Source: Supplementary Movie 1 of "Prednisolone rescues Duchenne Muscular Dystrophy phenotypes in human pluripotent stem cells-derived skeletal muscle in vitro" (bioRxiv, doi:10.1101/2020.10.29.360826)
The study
The authors differentiate human iPSCs into skeletal muscle fibres in vitro, compare the wild-type line NCRM1 with isogenic lines carrying engineered dystrophin gene mutations (DMD I, exon 52 deleted; DMD II, stop codon in exon 52), and test the glucocorticoid prednisolone.

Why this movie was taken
It is part of the contractile force assay. Muscle cells were grown for a week on micro-molded gelatin cantilevers (each cut 5 x 2 mm), which were then peeled from the substrate so they can curl. Bright field, seen from above, no fluorescent marker; contractile stress is calculated from each film's projected length. Top left and middle: DMD II; bottom left and middle: DMD I; left column KCTi medium, middle column KCTiP (KCTi plus prednisolone). Top right: wild type (KCTi in the plot legend). Bottom right: plot of contractile stress (Pa) against time (s), shaded bands are standard error for the whole chip. Electrical field stimulation at 99 Hz, started manually at about 2 s; recording about 8 s. Scale bars 1 mm.

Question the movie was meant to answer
How do the films of each line and medium behave before and during electrical stimulation, and do they differ?

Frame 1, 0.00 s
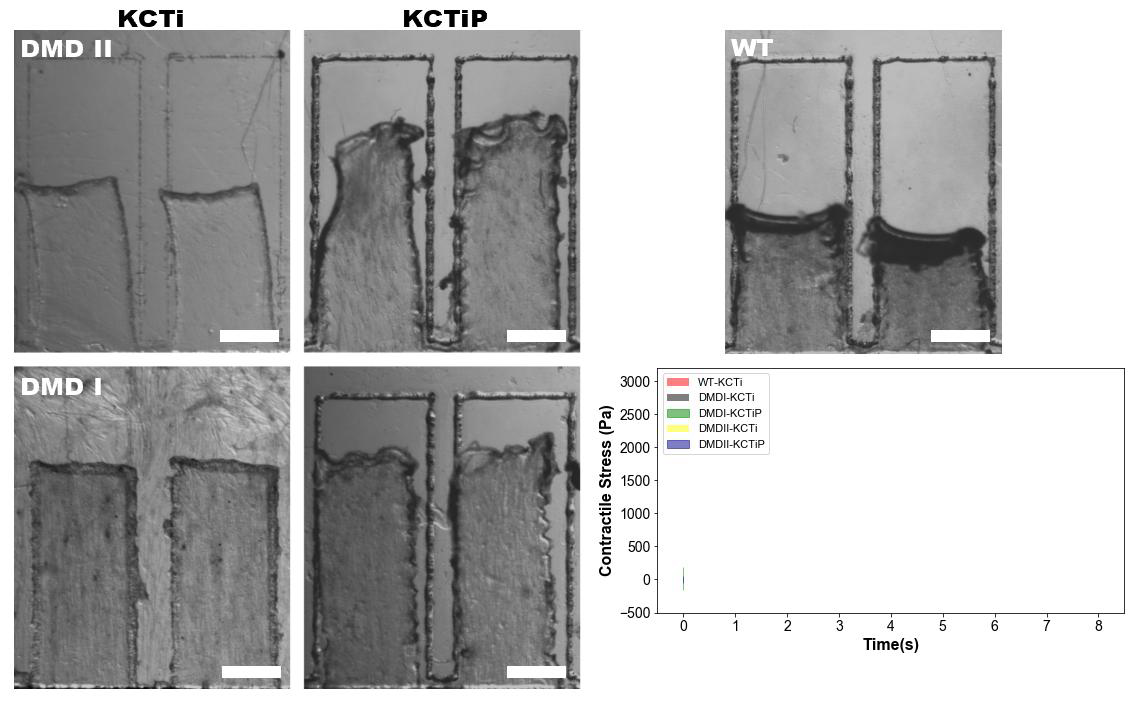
Each film is a sheet of iPSC-derived muscle fibres on a thin gelatin strip, anchored at its base and free at its tip. The micro-molded gelatin guides the fibres to lie along the strip, as the lengthwise grain suggests, clearest in the DMD I and prednisolone-treated DMD II films. When fibres shorten, they bend the strip and reduce its projected length. Normally, depolarization triggers calcium release from the sarcoplasmic reticulum, and myosin pulls on actin. At 99 Hz, calcium should not clear between pulses, so twitches should fuse into tetanus. Dystrophin links cortical actin through the dystroglycan complex to the matrix, so its disruption may weaken force transmission and the membrane; the test is whether mutant fibres still generate stress, and whether prednisolone helps.

No stimulus has been given, yet the films already sit short of their cut outlines where these are visible. The wild-type films reach less than half their length, their steep, rolled tips blocking light. Untreated DMD II films reach just over half but show little fibre texture, perhaps from sparse or thin muscle; treated films of both mutants reach roughly three-quarters or more. This resting curl probably combines passive tissue tension, basal tone and gelatin stress. The plot starts near zero, so stress is probably measured relative to this state, and curl alone cannot rank contractility.

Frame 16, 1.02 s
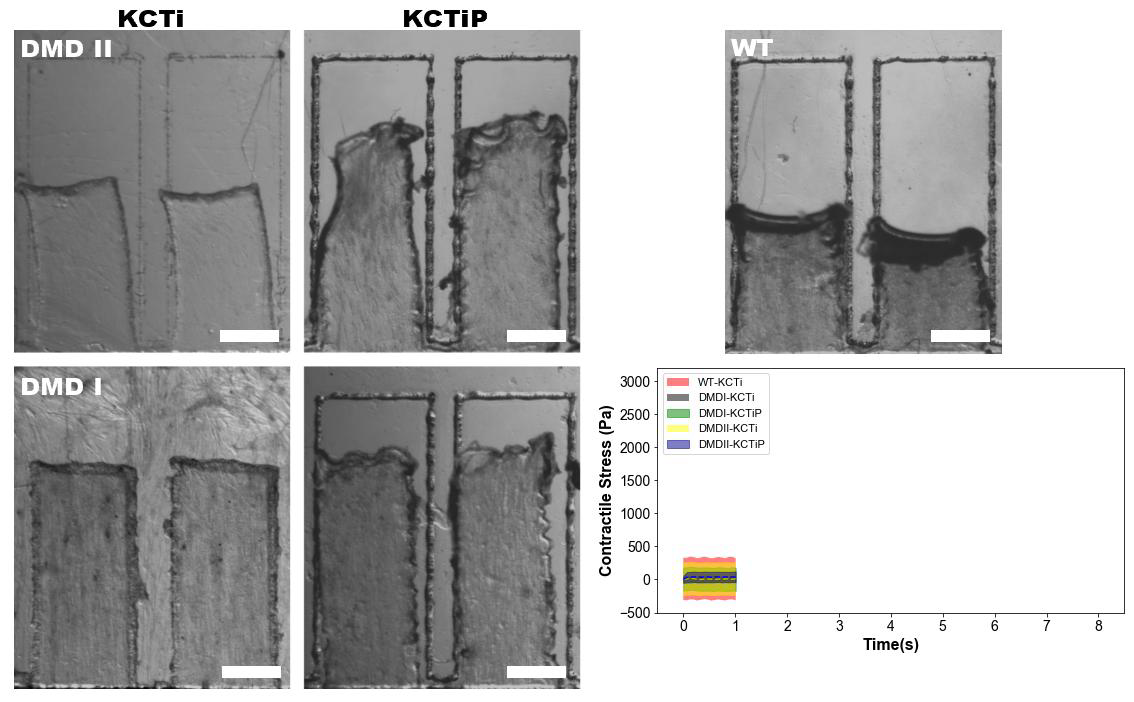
The fibres stay at rest in every line and medium: no film tip twitches or beats before the stimulus. The resting curl is therefore a steady balance between inward tension and the bending stiffness of the gelatin. Passive tissue tension, gelatin stress or sustained low-level actomyosin tone could each hold it, and stillness cannot separate them. With no visible firing to complicate the baseline, a later shortening timed to the pulses could be attributed to evoked contraction.

The stress traces agree, staying flat near zero. The faint ripple on the wild-type band matches a tremor of only 2 to 3 µm, about four times a second, in both wild-type tips while the substrate around them stays still. Two separately cut films would not readily beat in step, so bath motion rocking the curled tips is more likely than spontaneous contraction. The shaded bands are already wide, about ±300 Pa for wild type, ±250 Pa for untreated DMD II and narrower for the rest. Films zeroed one by one should show almost no spread at rest, so the baseline was probably subtracted as a group mean, and the width reflects differences in resting stress between films on a chip.

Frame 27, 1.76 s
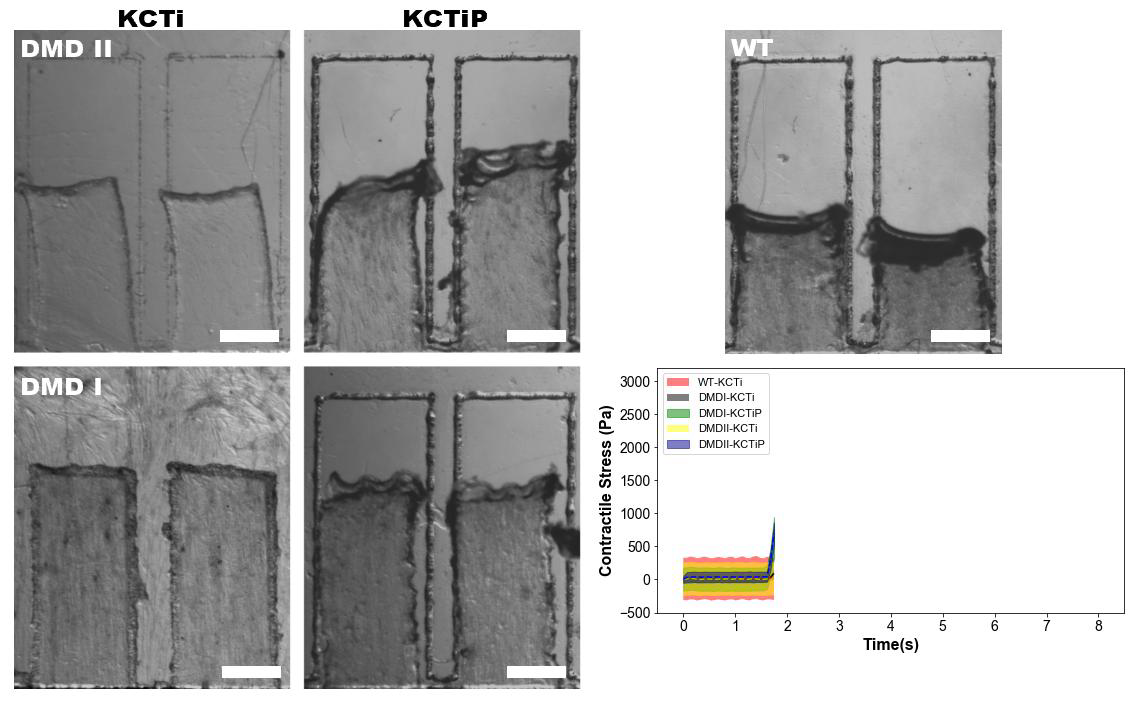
The prednisolone-treated fibres of both mutants have begun an evoked contraction, so neither dystrophin mutation by itself abolishes excitation or force generation. All four treated films were essentially still at 1.63 s, yet by 1.76 s their tips have bent back toward the base by about 0.5 to 0.9 mm, furthest in the left DMD II film; its right neighbour moves no more than the DMD I films. Such a fast, shared onset fits depolarization by the field, calcium release and myosin cycling, not slow gelatin relaxation. The left DMD II film bends lopsidedly, probably because fibres are unevenly distributed or oriented across its width. The plot agrees: both treated traces rise steeply, with bands reaching about 900 Pa.

Untreated DMD I fibres contract as well, starting just as promptly but far more weakly: both tips draw in by only 0.05 to 0.1 mm. At least some of these fibres are therefore excitable, and what they lack is the size of the response. Wild-type and untreated DMD II films have not moved. This is not yet evidence of weakness or delay, because the stimulus was started by hand and onset may differ between recordings.

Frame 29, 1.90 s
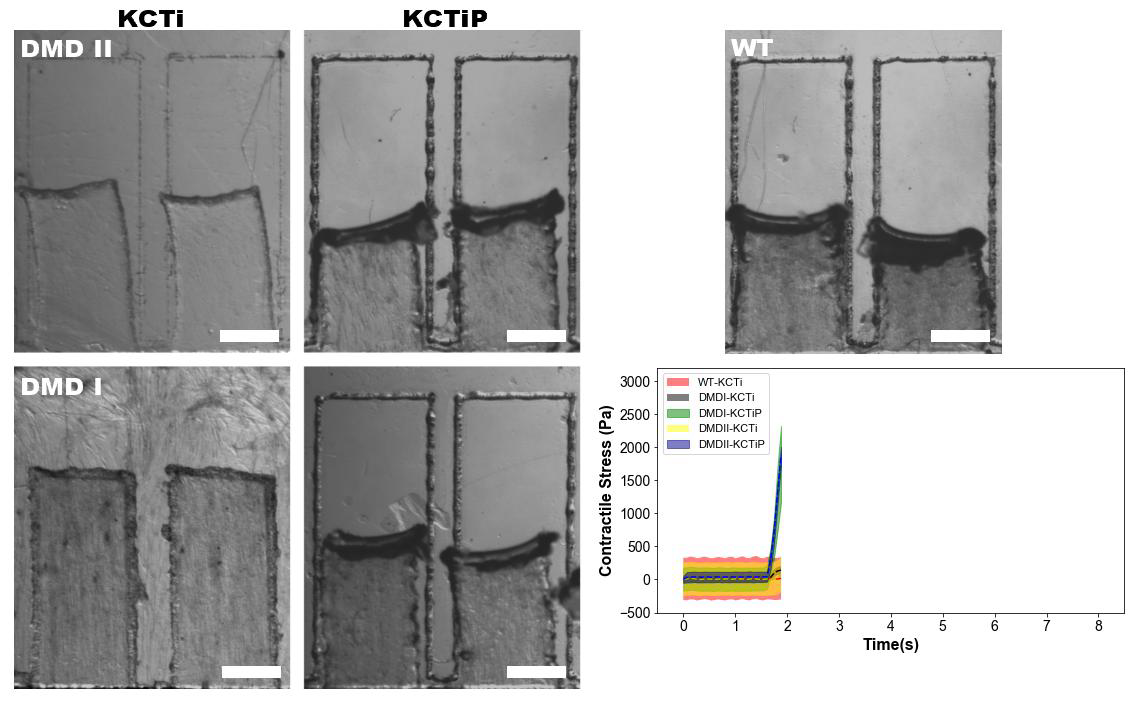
The treated mutant fibres keep building force, with no relaxation between observations: all four film tips are pulled roughly 0.75 to 1.05 mm further toward the base in 0.14 s, and their edges thicken into dark, steep rolls. The DMD II mean nears 2,000 Pa, with DMD I slightly behind, and both still climb. This probably reflects calcium staying high, with more crossbridges taking up the slack in elastic tissue and gelatin. It fits fused tetanus, but sampling every 0.07 s is too slow to resolve single 99 Hz twitches. The left treated DMD II film is still slanted although its lagging side has begun to catch up, so uneven pull across its width persists. The wide DMD I band points to strong film-to-film variation.

Untreated DMD I fibres respond weakly but clearly: their tips have drawn in by 0.10 to 0.15 mm and the trace has turned up by just over 100 Pa. Untreated DMD II fibres now join in: from about 1.83 s both tips shift toward the base together, by roughly 0.05 mm so far. The cut outline around them stays put, so this is probably a small evoked contraction. Wild-type films remain still, and differing manual onset remains possible.

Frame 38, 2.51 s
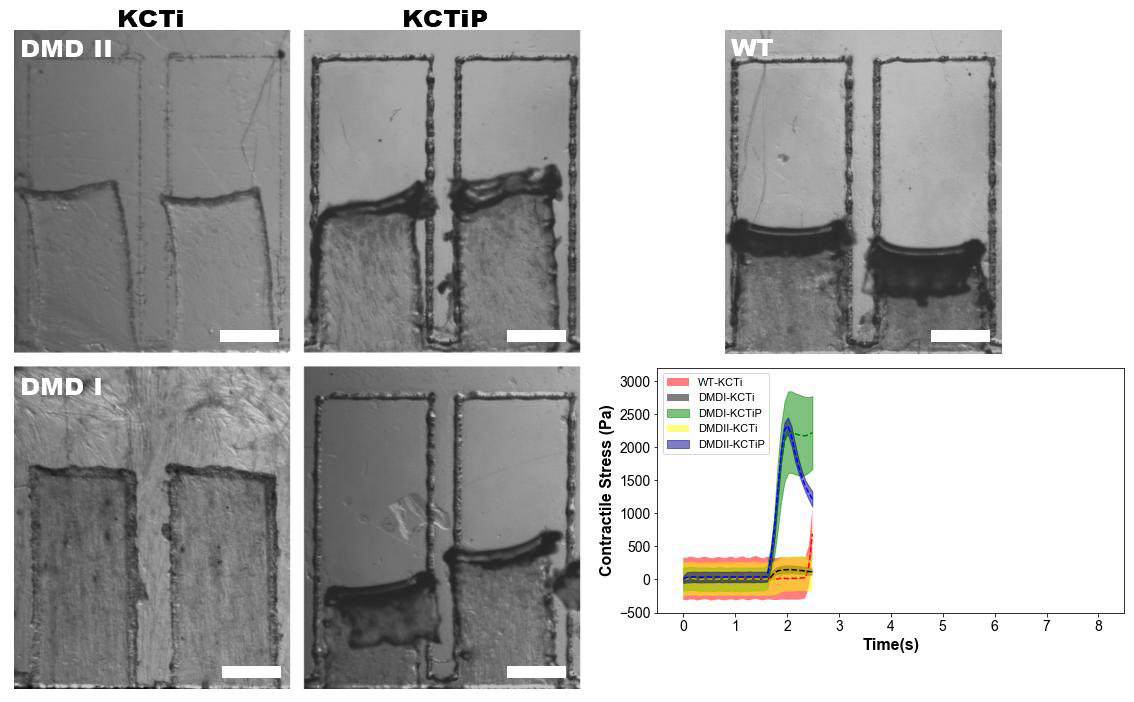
The treated mutants now differ in how well they hold force. The DMD II fibres peak near 2,300 Pa at about 2.0 s, then weaken smoothly, their films uncurling as stress falls to roughly 1,250 Pa. The DMD I mean stays near 2,200 Pa, but it hides two behaviours: the left film rolls further and stays folded, while its neighbour peaks and then partly relaxes. If the pulses continue, the decline is tetanic fade, perhaps from failing membrane excitability or reduced calcium release. If they stopped, it is relaxation, though the neighbours' divergence suggests local differences, including possible sticking of the folded film. My earlier suggestion of sustained high calcium fits only the rise.

Wild-type fibres begin contracting at about 2.4 s, both films pulling toward their bases as mean stress passes 500 Pa. Excitation–contraction coupling takes milliseconds, so the roughly 0.7 s lag probably reflects manual switching.

Untreated DMD I fibres peaked near 150 Pa at about 2.0 s and are already easing. Untreated DMD II fibres instead hold their small shortening, with tips 0.07 to 0.08 mm in and the stress band raised by roughly 80 Pa.

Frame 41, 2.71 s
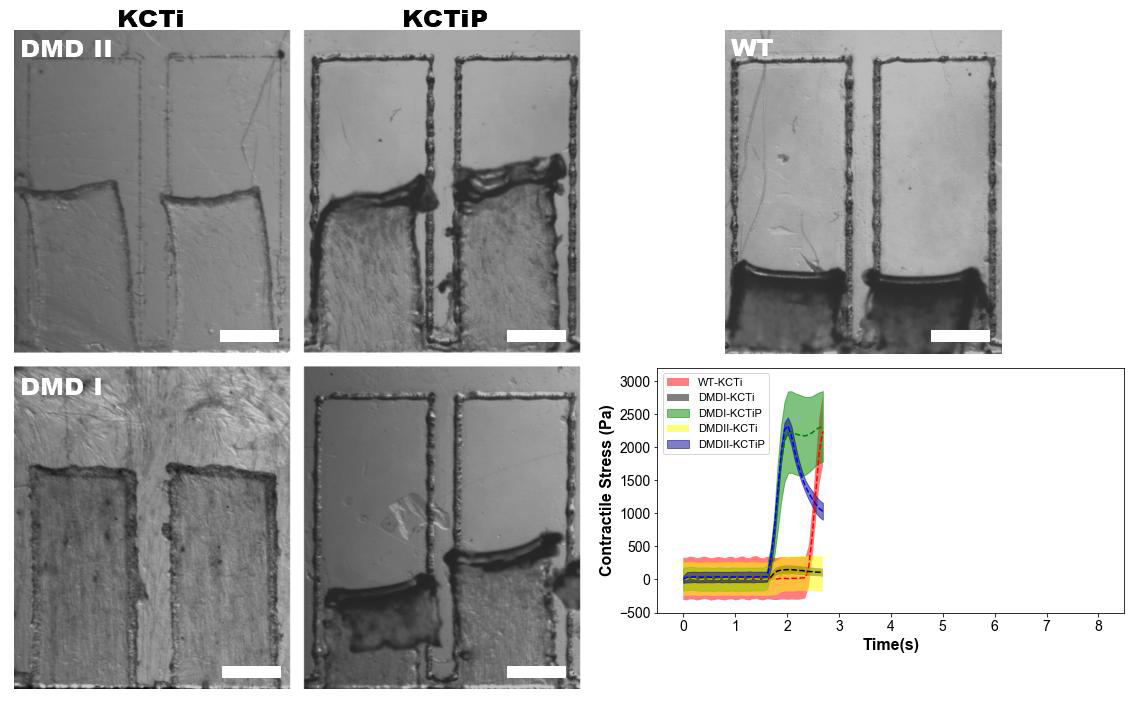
Wild-type fibres develop strong force without prednisolone, so KCTi medium itself permits powerful contraction. Their mean stress climbs from about 700 to 2,250 Pa in 0.2 s as both tips pull roughly 0.5 to 0.7 mm closer to the base and the folded flaps sweep back over the strips. This already matches the treated mutants' peaks, at a similar rise rate, so the late start does not look like sluggish activation. The rise slows in the last step, perhaps as crossbridge recruitment and elastic stretch near their limit, though these tightly folded films also have little projected length left to lose.

Treated DMD II fibres keep losing force, but more slowly, reaching about 1,050 Pa. This could be fade settling toward a residual active level or the slower tail of relaxation. Treated DMD I fibres hold near 2,300 Pa with little film movement.

Untreated DMD I fibres drift down toward 100 Pa, and untreated DMD II hold their shortening of less than 0.1 mm. Both untreated mutants have now answered, yet neither moves even a fifth as far as wild type in the same medium, which points to a mutant deficit in force rather than a missed stimulus.

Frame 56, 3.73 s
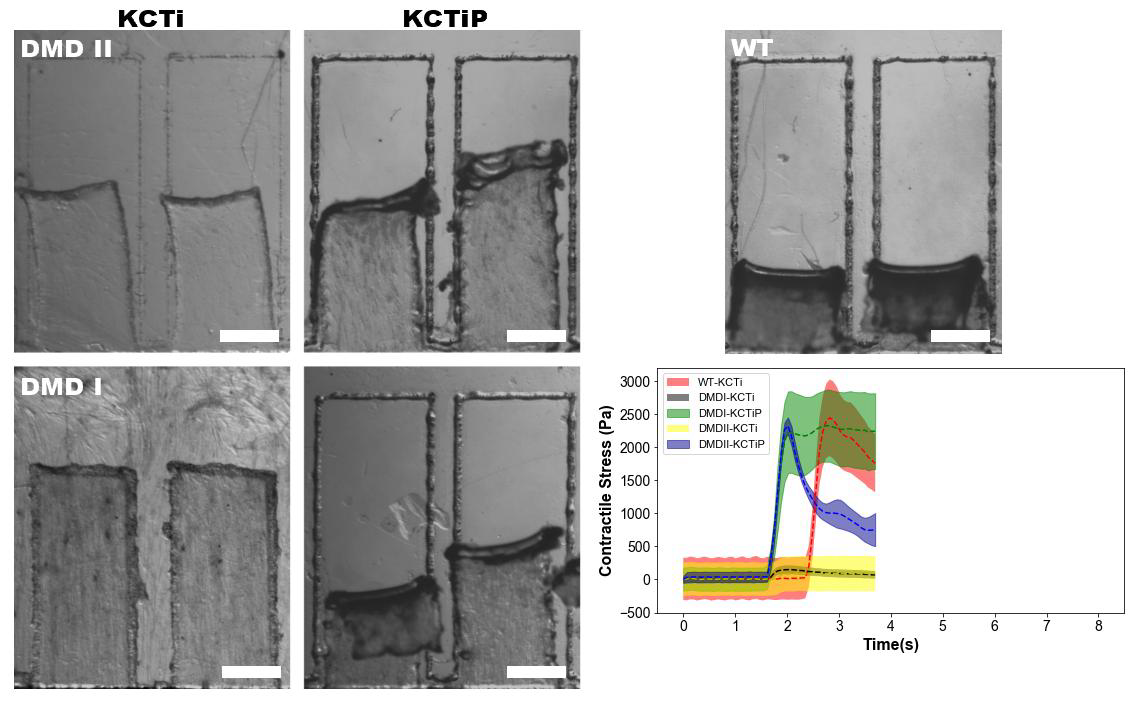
Wild-type fibres reach their peak, about 2,450 Pa near 2.85 s, then lose force, falling to roughly 1,750 Pa; the right film eases outward almost at once, the left only after about 3.4 s. Fading after the peak is therefore not peculiar to dystrophin-mutant muscle. It is slower here, though: about 30% lost in 0.9 s, whereas treated DMD II fibres lost half in about 0.6 s. If pulses continue, declining excitability or calcium release could explain both, with DMD II fibres perhaps less able to sustain activation.

The treated DMD II decline is not a simple relaxation: both films contract again in step, pulling in by nearly 0.2 mm to a second peak near 3.0 s, uncurling, then starting a third pull by 3.73 s. Passive recoil would not reverse like this, so fibres are still being reactivated. Mean stress shows this only as a pause near 1,000 Pa before slipping to about 750 Pa. Treated DMD I fibres average a steady 2,250 Pa, but the left film folds slightly further as the right relaxes a little.

Untreated DMD I fibres sink toward baseline, while untreated DMD II films keep their small, steady shortening.

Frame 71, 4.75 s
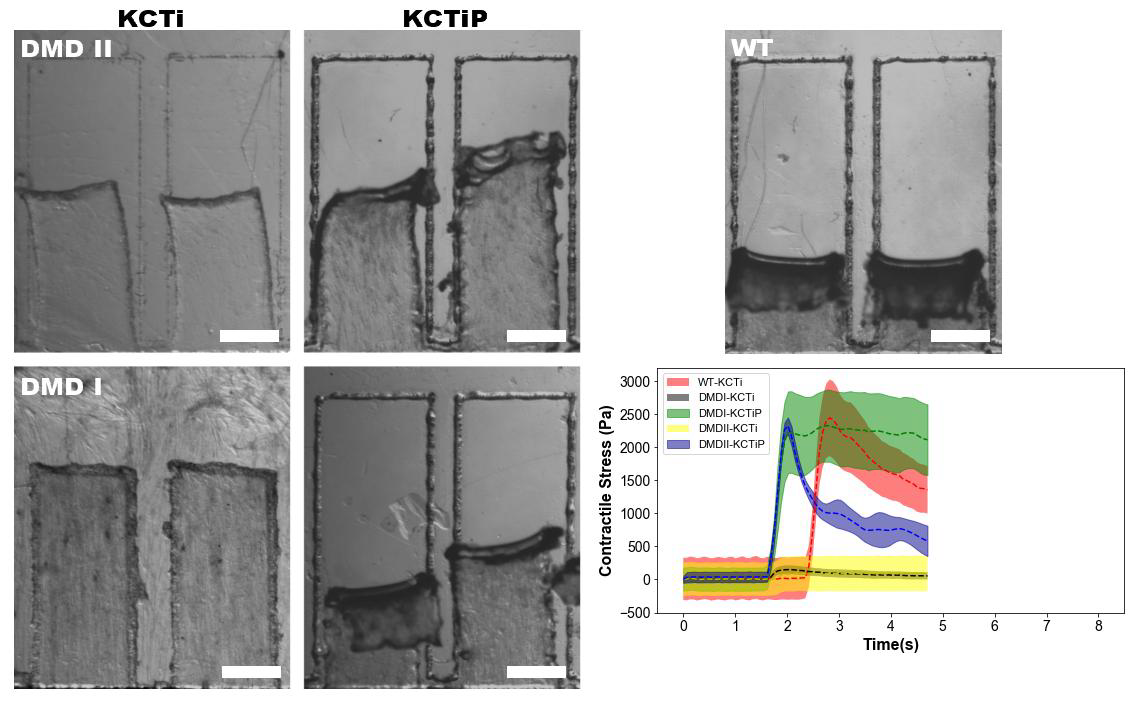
Wild-type fibres keep losing force, but more slowly: stress falls from about 1,750 to 1,350 Pa, the tips ease outward by 0.1 to 0.2 mm, and the folded flaps swing back, uncovering the strips near the base. If stimulation had stopped, reuptake of calcium into the sarcoplasmic reticulum would usually end a contraction within hundreds of milliseconds. A decline lasting seconds therefore favours fade during continued pulses, although slow calcium clearance in immature fibres or viscoelastic recoil could contribute.

At 1.9 s after their peaks, wild-type fibres have lost about 45% and treated DMD II fibres had lost nearly 70%. Both treated DMD II films complete their third pull near 3.85 s and make a fourth, only 0.03 to 0.05 mm, near 4.6 s: the waves recur about every 0.8 s and shrink as mean stress slips to roughly 600 Pa.

Treated DMD I fibres slip only to about 2,100 Pa, but the right film does the same thing, relaxing until 4.3 s and then pulling in by 0.15 mm. Intermittent reactivation is therefore not confined to DMD II. The tightly folded left film begins to open slightly, which weakens the idea that it was stuck. Untreated DMD I nears baseline; untreated DMD II barely changes.

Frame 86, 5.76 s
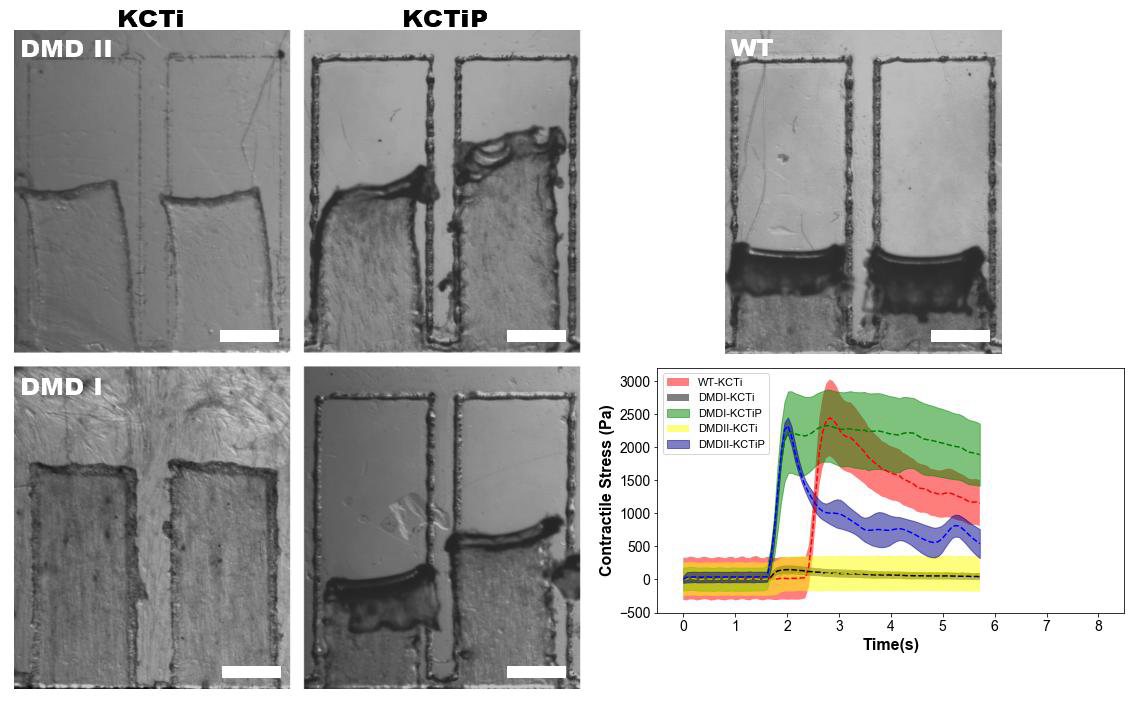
Treated DMD II fibres briefly regain force: their mean stress bottoms near 550 Pa at about 4.9 s, climbs to roughly 800 Pa by 5.3 s, then drops back. The two films shown contract together as well, but by only about 0.05 mm and roughly 0.3 s later, so the whole-chip mean is probably led by films that are not shown. Passive recoil of the gelatin or simple calcium clearance would not readily produce repeated rebounds. Groups of fibres may recover and drop out again under continued pulses, or fire spontaneously.

Treated DMD I fibres now weaken in both films, whose tips ease outward by 0.1 to 0.2 mm as stress slips from about 2,100 to 1,900 Pa, the right one with a small inward pull near 5.4 s. They too fade, but later and more slowly. Wild-type fibres pause near 1,300 Pa, as the right film draws in very slightly near 5.2 s, then ease to about 1,170 Pa, roughly half their peak, with the left film opening more than the right.

Untreated DMD I fibres are close to baseline, while untreated DMD II fibres still hold almost all of their small evoked shortening.

